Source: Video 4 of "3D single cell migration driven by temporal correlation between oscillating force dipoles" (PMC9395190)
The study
The authors put single fibroblasts, mainly mouse NIH3T3, into a cell-derived matrix (CDM), a soft fibronectin-containing meshwork left behind after a dense fibroblast culture is lysed. They film the cells and the matrix deformation around them, and ask what distinguishes cells that migrate from cells that do not.

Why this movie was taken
It is part of the basic description of the cytoskeleton of cells in the CDM. One cell is shown in two side-by-side panels. Left: microtubule signal in greyscale (the paper does not name the live label for this movie; a related still figure uses α-tubulin staining). Right: the same field in what looks like phase contrast, with the cell and the surrounding matrix. No drug treatment is mentioned. The cell line is not stated for this movie; NIH3T3 is likely. The printed clock runs from 00:00:00 to 01:07:00, apparently hh:mm:ss (the caption says hh:mm); about 135 distinct frames suggest roughly 30 s per frame. Scale bar 25 µm.

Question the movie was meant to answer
How is the microtubule signal distributed in a cell inside the matrix, and how do this distribution, the cell's shape and its position change, if at all, over time?

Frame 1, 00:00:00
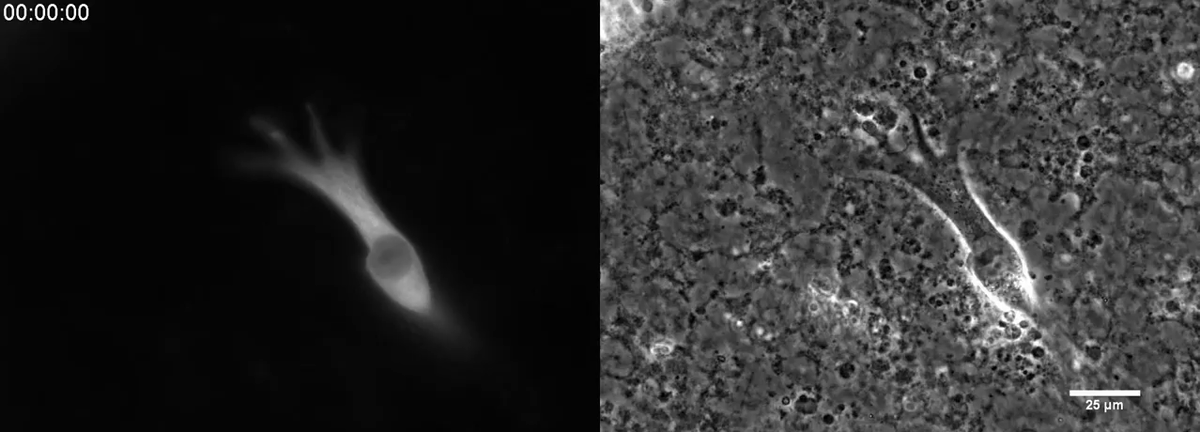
A single fibroblast, probably NIH3T3, sits in a soft, fibronectin-containing meshwork left by earlier cells, its shape already polarised along one axis. Fibroblasts in such matrix typically extend actin-driven protrusions, grip fibres through integrins and pull with actomyosin. Microtubules, usually growing outward from a centrosome near the nucleus, stiffen long extensions, carry cargo into them and help keep one end different from the other. The movie asks how the microtubule signal is arranged along this cell, and whether arrangement, shape and position change together.

At this moment the cell splits at one end into several finger-like protrusions, while the other tapers behind the nucleus into a faint, thin tail. The microtubule signal fills the shaft between nucleus and protrusions and the cytoplasm behind the nucleus, leaves the nucleus dark, and continues more weakly into the fingers. That weakness may mean fewer microtubules, or just thin or out-of-focus processes. Single filaments are not resolved, so soluble tubulin could contribute, depending on the label. The nucleus lies well back toward the tapered end, a layout that suggests a branched front and a trailing rear, but one frame cannot show movement, so the direction of travel is still a guess.

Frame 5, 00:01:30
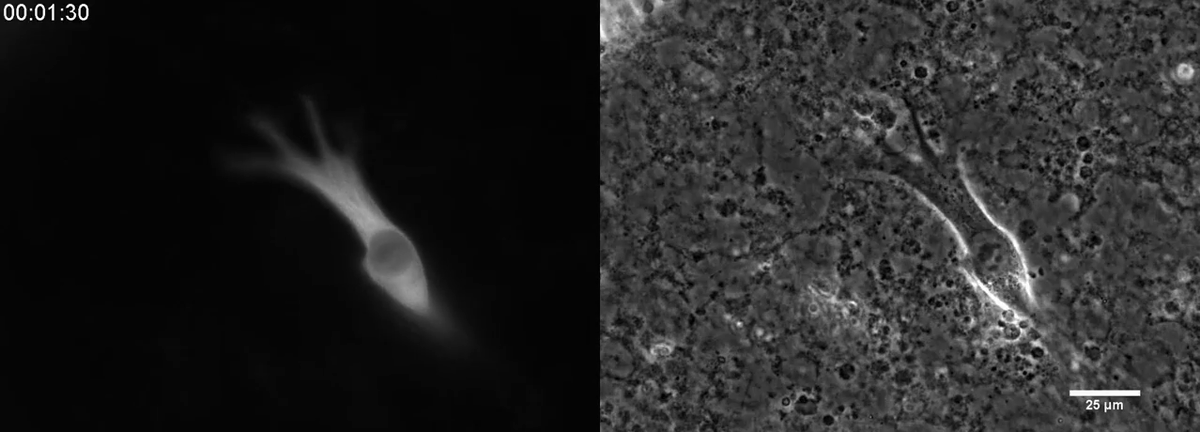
The cell is already moving its nucleus and probing at the front, although its overall outline barely changes over these 90 seconds. The nucleus advances about 1.5 µm toward the branched end while nearby matrix particles shift by well under half a micrometre and the rear stays put. The thin side finger reaches roughly 4 µm farther in both panels, which fits local actin-driven extension; focus alone would not lengthen it in both. So the first movements are inside the cell and at a finger tip, not displacement of the whole cell.

The microtubule signal still fills the shaft and the cytoplasm behind the nucleus. Faint lengthwise streaks in the shaft lead toward the fingers, which would fit microtubules bundled along the cell axis. In other fibroblasts, individual microtubules grow and shrink within seconds to minutes, so the stable overall distribution probably reflects turnover within a lasting array rather than frozen filaments, though this movie cannot resolve that.

Beside the nucleus, the cell margin becomes slightly more notched, with a break in its bright phase edge. This could be a small local bulge or retraction, or focus. Behind the nucleus, the cytoplasm is densely granular, probably with vesicles and other organelles.

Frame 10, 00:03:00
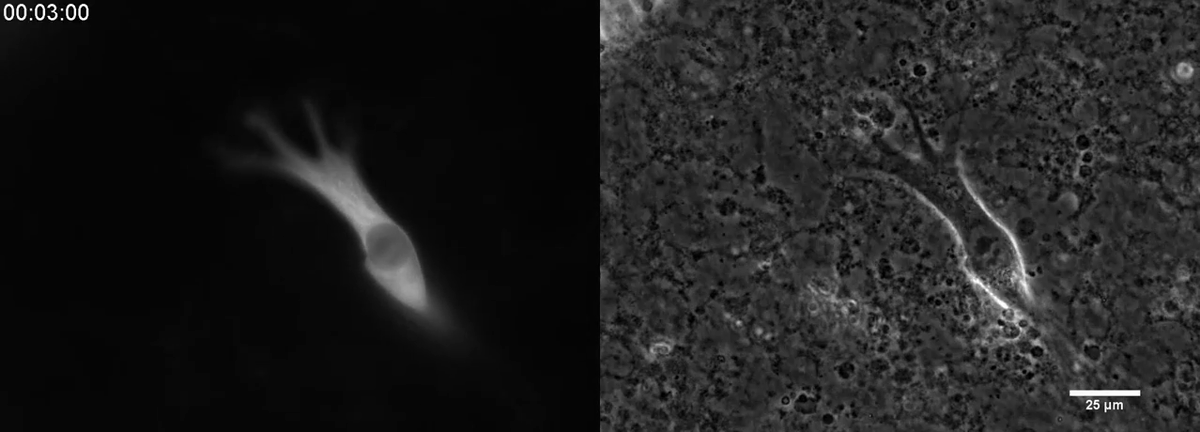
The nucleus keeps moving toward the branched end while the rest of the cell largely stays put. The nucleus and its dark nucleoli shift another 2 µm or so in small, same-direction steps relative to nearby matrix particles, which hardly move, continuing the slow advance of the first 90 seconds. The tapering rear holds its position, and the processes change by no more than about 2 µm, so this is movement inside the cell and not yet whole-cell migration. In other fibroblasts, actomyosin can pull the nucleus forward or squeeze it from behind, and microtubule motors can also move it. This movie cannot tell these apart, and a focus change could contribute to so small a shift.

The microtubule signal remains strongest in the shaft and behind the nucleus, with lengthwise streaks still leading into the processes, so the array shows no visible redistribution as the nucleus shifts.

The break in the cell's edge beside the nucleus has closed again, though a slight notch remains, so it did not mark the start of a sustained retraction.

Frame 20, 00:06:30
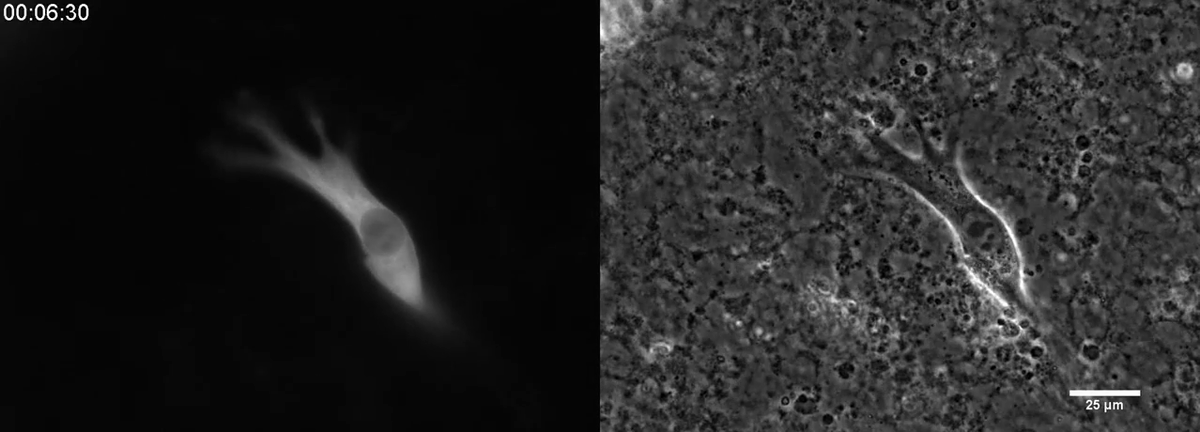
The nucleus continues toward the branched end, now faster: it moves about 5 µm in 3.5 minutes, and its nucleoli shift the same way in phase contrast while nearby matrix particles stay put. The nucleoli keep their orientation, so this is translation and not rotation in place, and a brief focus change is an unlikely explanation. The nucleus slides past the notch in the cell margin, and the cytoplasm behind it lengthens. The rear of the cell body follows by only 2-3 µm, so the nucleus moves within a cell still held at its rear.

The front is extending at the same time. The microtubule signal in the two leading processes reaches roughly 4-8 µm farther, while the thin side finger fades and shortens. Protrusion and nuclear advance therefore run together from early on, although the blurred tips make the exact length uncertain.

Actomyosin pulling from the front or contraction behind the nucleus could move the nucleus, as could microtubule motors acting on the nuclear envelope; force is not visible here. The microtubule signal parts around the nucleus and fills the space left behind it, with streaks still running along the shaft. Its slight overall dimming could be bleaching or focus, so it does not show microtubule loss.

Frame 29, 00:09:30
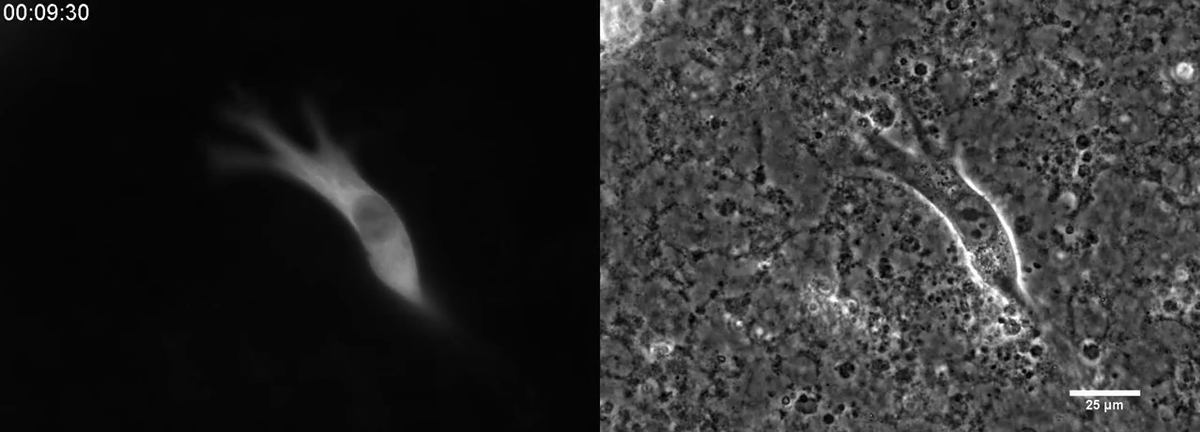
The nucleus keeps advancing toward the branched end, another 4-5 µm in three minutes, at about the earlier pace. Its nucleoli again move with it while nearby matrix particles stay in place. The tapered rear shifts little, so the stretch of granular, organelle-rich cytoplasm behind the nucleus lengthens further. The cell is still moving its contents forward faster than it moves its rear, probably because the tail remains attached to matrix fibres.

As the nucleus leaves the notched region, the margin there smooths out, perhaps because tension or local volume is redistributing around it.

The microtubule signal still surrounds the nucleus and remains strong behind it, with streaks leading into the shaft. The array therefore accommodates the moving nucleus without visibly breaking up, though this does not show that microtubules drive it. One front process looks slightly longer in both panels, possibly a modest extension, but the other fingers sharpen and blur with focus, so a general advance of the front is not established.

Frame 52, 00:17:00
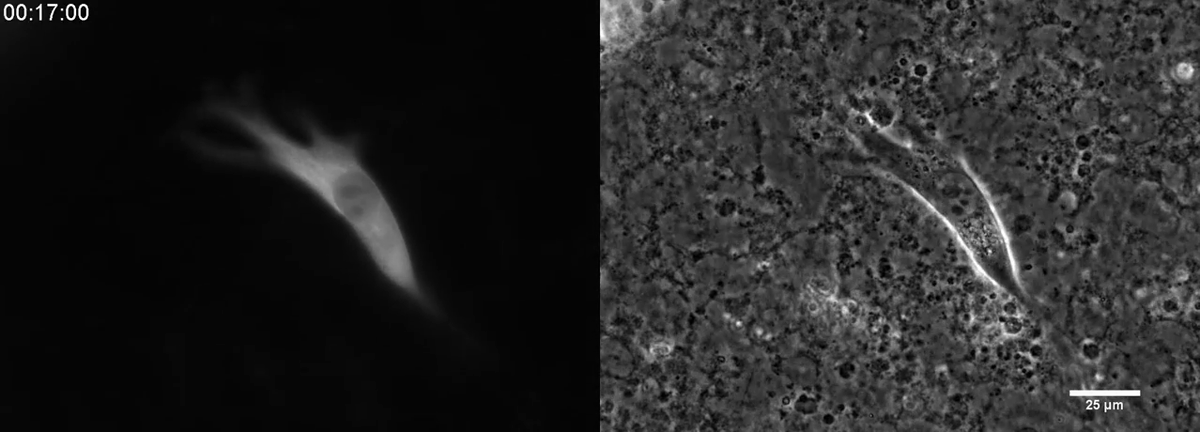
The cell is moving as a whole, not just shifting its nucleus. The nucleus advances about 12 µm in 7.5 minutes, a steady pace close to before, while nearby matrix particles stay put. The rear of the cell body now follows: its bulge smooths into a straight taper that draws forward by about 6 µm. Actomyosin contraction probably shapes the rear, though the faint tail still seems attached.

The front is remodelling too. The two leading processes reach roughly 10 µm farther and curve toward each other around a gap, continuing their earlier extension. The side branch shortens while a small spike forms near its base, suggesting that the cell tests several directions and keeps only some.

The microtubule signal extends into the growing processes and stays strong behind the nucleus. A small bright spot just behind the nucleus could be the centrosome, but overlapping microtubules could look alike.

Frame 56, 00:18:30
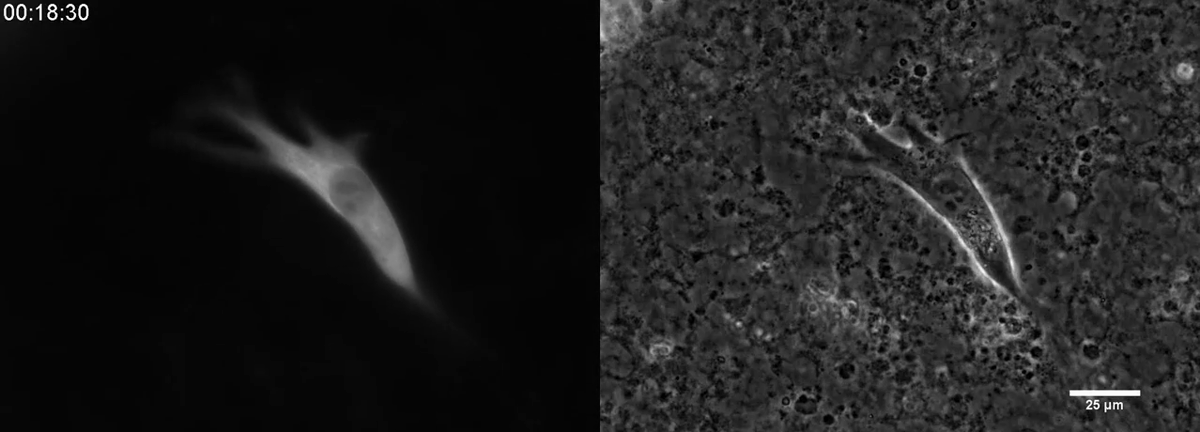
The cell keeps moving its nucleus forward while its front continues to explore and its rear stays anchored. The nucleoli advance about 2 µm in these 90 seconds, near the earlier pace, while neighbouring matrix particles stay put. The narrow rear does not measurably retract, so its forward draw seems to come in episodes, probably limited by adhesions in the tail. The organelle-rich cytoplasm stretches slightly behind the nucleus, with its rearmost granules almost in place.

At the front, the two leading processes now splay apart instead of curving toward each other. The outer one straightens and probably reaches a few micrometres farther, though its faint tip makes the length uncertain. The small spike near the side branch becomes more distinct in both panels, which fits continued local actin-driven probing, with some contribution from focus possible.

The microtubule signal follows the splayed processes and still fills the cytoplasm behind the nucleus, so the array keeps its overall polarity as the front changes shape.

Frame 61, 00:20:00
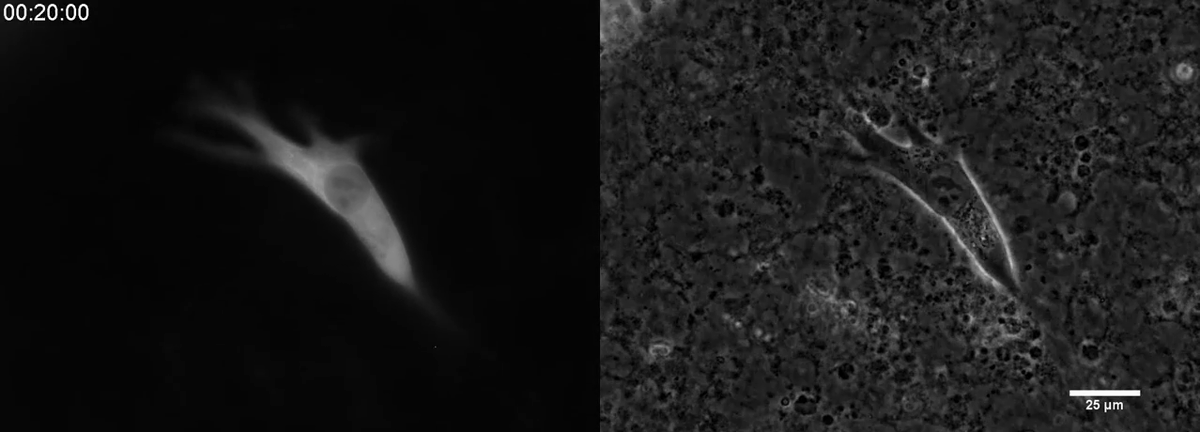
The cell keeps hauling its contents forward inside a still-anchored outline. The nucleoli advance another 1.5-2.5 µm over these 90 seconds, in small steps at about the earlier pace, while matrix particles and the rear tip barely move. The lower nucleolus shifts more than the upper one, so the nucleus may also be turning or deforming slightly.

The organelle-rich cytoplasm now follows. The rear edge of the granular zone draws forward by perhaps 3 µm, leaving a smoother, granule-poor taper, whereas in the previous interval its rearmost granules lagged. Rear contraction pushing cytoplasm forward, or organelle transport along microtubules, could do this; changing focus may also hide some granules.

The front shows no clear net extension. The leading processes stay splayed, and the small spike persists in the microtubule panel although it fades in phase contrast. The microtubule signal still encloses the nucleus and fills the taper, so the organelles move forward without a matching retreat of that signal.

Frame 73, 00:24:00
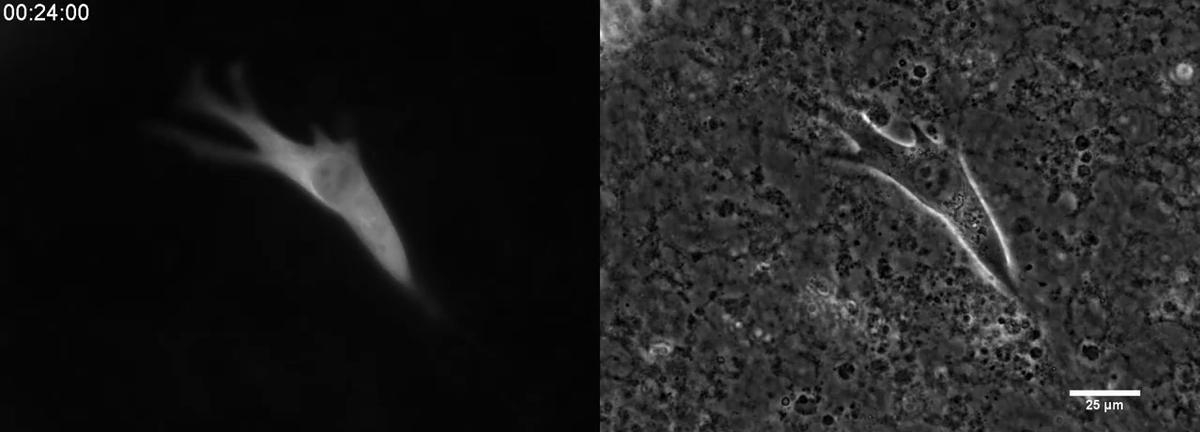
The cell's nucleus begins to rotate while it is still being carried forward. Its nucleoli swing around the nuclear centre by about a quarter turn in four minutes, all in the same direction and mostly after 21:00: the long nucleolus that capped the front now lies to one side, with the smaller ones opposite it. The same turn appears in both panels and the nuclear outline stays round, so a focal change or deformation would not explain it. Torque from dynein pulling on microtubules attached to the nuclear envelope is one candidate, since dynein is reported to drive nuclear rotation in other motile fibroblasts (work cited in PMC3972233); actomyosin flow around the nucleus is another, and this movie shows neither.

The nuclear centre advances about 5 µm against nearly stationary matrix particles. Granular cytoplasm spreads into the space it vacates, while its rearmost part advances only slightly. The rear taper slims and draws in by about 2 µm, and the visible tail becomes shorter and fainter, though bleaching or focus could hide its tip.

At the front, the leading processes separate more clearly and reach roughly 5 µm farther, while the side branch and its spike shorten. Microtubule signal occupies the lengthening processes, consistent with support or transport there, but does not show whether microtubules lead or follow actin-driven extension.

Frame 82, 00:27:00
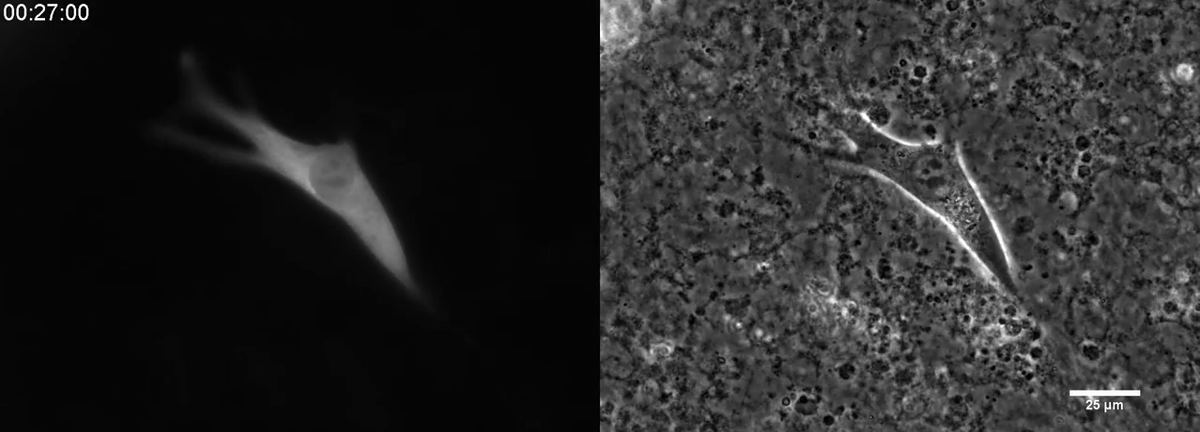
The cell stalls its nucleus in place but keeps turning it. The nuclear centre moves only about 1 µm in three minutes, well below the earlier pace, while the nucleoli swing a further 60° or so in the same direction, bringing the long one to the rear side. The rotation is therefore not simply rolling along with the advance. Uneven pulling by microtubule motors or actomyosin on the nuclear envelope could turn it, and the nucleus may be meeting resistance where the shaft narrows; neither is visible.

The organelle-rich zone condenses behind the nucleus and its rear edge draws forward by roughly 5 µm, so nuclear and organelle movement can partly uncouple. Rear contraction or transport along microtubules could move the organelles.

The spike beside the nucleus retracts within the first two minutes, and the notched margin becomes one smooth concave arc, as expected when a weakly attached protrusion yields to cortical tension. Farther forward, one branch probably lengthens by several micrometres and gains a brighter, rounded tip as its neighbour fades; focus may exaggerate this contrast.

The rear point moves by no more than 1-2 µm. The microtubule signal still fills the granule-poor taper, so the organelles again advance without the array withdrawing.

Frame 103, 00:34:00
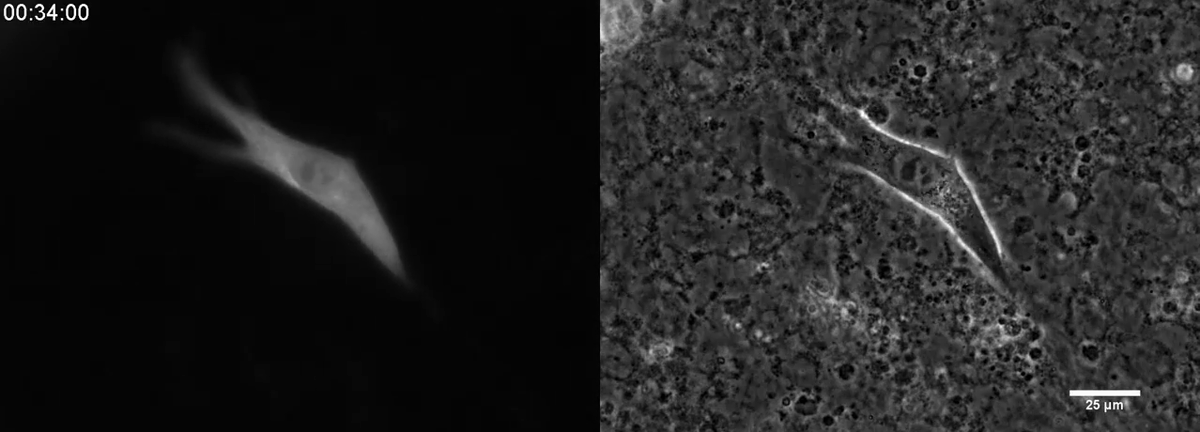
The cell finishes turning its nucleus, resumes the nuclear advance, and pulls in a side anchorage. The nucleoli swing another 70-80° in the same direction by about 31 minutes, then hold their orientation almost unchanged. Since 20 minutes the nucleus has turned through roughly two-thirds of a rotation, about 250°. Forward movement picks up at 30-31 minutes, as the rotation dies away, and carries the nucleus about 5 µm at a fairly even pace. Turning and advancing are thus partly separate movements, though what switches between them is not visible.

The pointed corner of the cell body beside the nucleus draws inward by about 5 µm, mostly in the last 90 seconds, and the concave margin straightens. An adhesion there probably slipped or let go, and its release may have eased the nucleus forward, although nuclear movement begins earlier. The organelle-rich zone follows by several micrometres, and the rear of the bright cell body draws in by about 5 µm as the taper narrows, but the faint tail still seems attached.

At the front, one leading process becomes broader in the microtubule panel while the other fades, suggesting that the cell increasingly favours one branch; focus may exaggerate this. Microtubule signal still spans the taper, body and dominant process, so the array adapts without a visible break.

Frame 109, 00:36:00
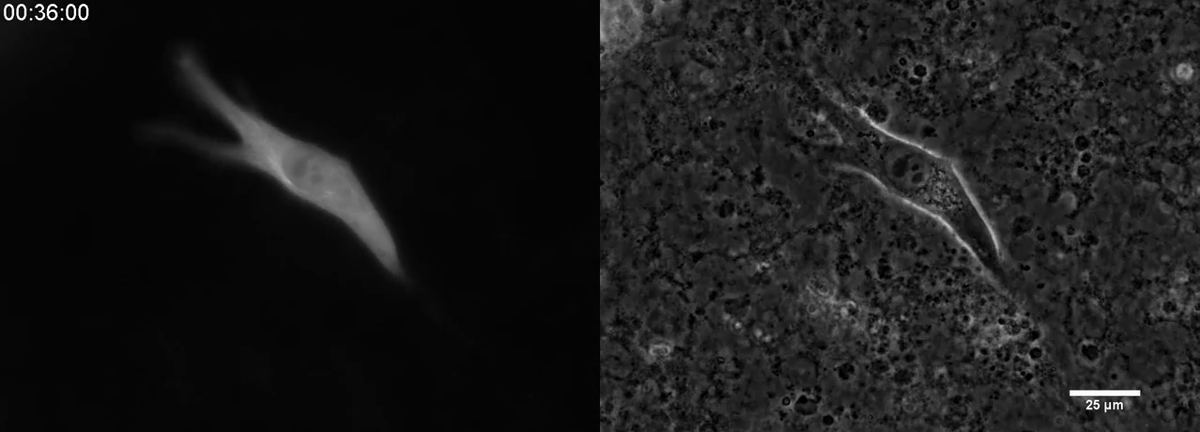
The cell continues its resumed nuclear advance, with its organelles following and both ends holding. The nucleoli move another 3-4 µm in two minutes, keeping much the same arrangement, so this is mainly translation of the nucleus rather than turning. The organelle-rich zone follows by about as much, leaving more granule-poor cytoplasm in the taper.

As the nucleus enters the narrower shaft, the margin beside it bows outward by 1-2 µm on the side away from the corner. The nucleus is probably pushing against the cortex there, which fits the idea that it meets resistance in the shaft. The corner shifts only slightly, so its earlier release did not become a larger collapse.

The rear point stays put, and a faint tail is traceable farther back again, weakening the retraction suggested at 24 minutes. Both leading branches persist without clear extension. Microtubule signal forms a brighter band along the front flank of the nucleus, possibly filaments crowded against the cortex, though sharper focus may enhance it.

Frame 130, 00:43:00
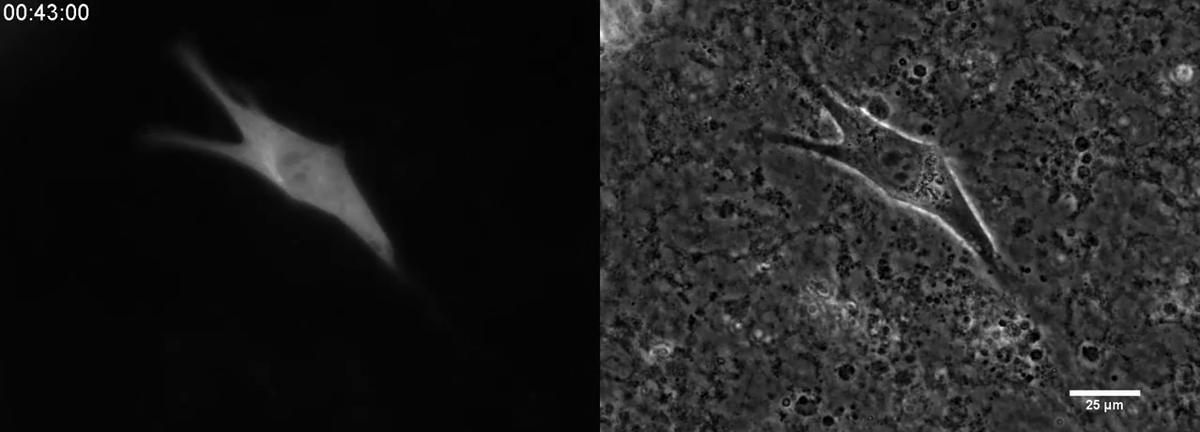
The cell gathers its nucleus and organelles farther forward, while its rear corner becomes a site of renewed protrusion. The nucleoli advance about 5 µm in seven minutes, mostly in the first two to three, so the nuclear run slows again. The granular organelles pack closer behind the nucleus as the taper becomes narrower and more concave, probably through rear contraction squeezing cytoplasm forward. Its microtubule-bright end recedes a few micrometres, although the phase outline barely follows and a faint tail persists.

At the corner, a short spike emerges by about 39:30, is clearest around 40:30, then shortens. The corner stays sharper, suggesting a brief probe and perhaps renewed local adhesion. Both leading branches persist and look slimmer, without clear net extension, so the cell has not yet committed to one.

A bright microtubule focus behind the nucleus travels forward with it, strengthening the centrosome interpretation. The band on the front flank also persists, making a momentary focus change less likely.

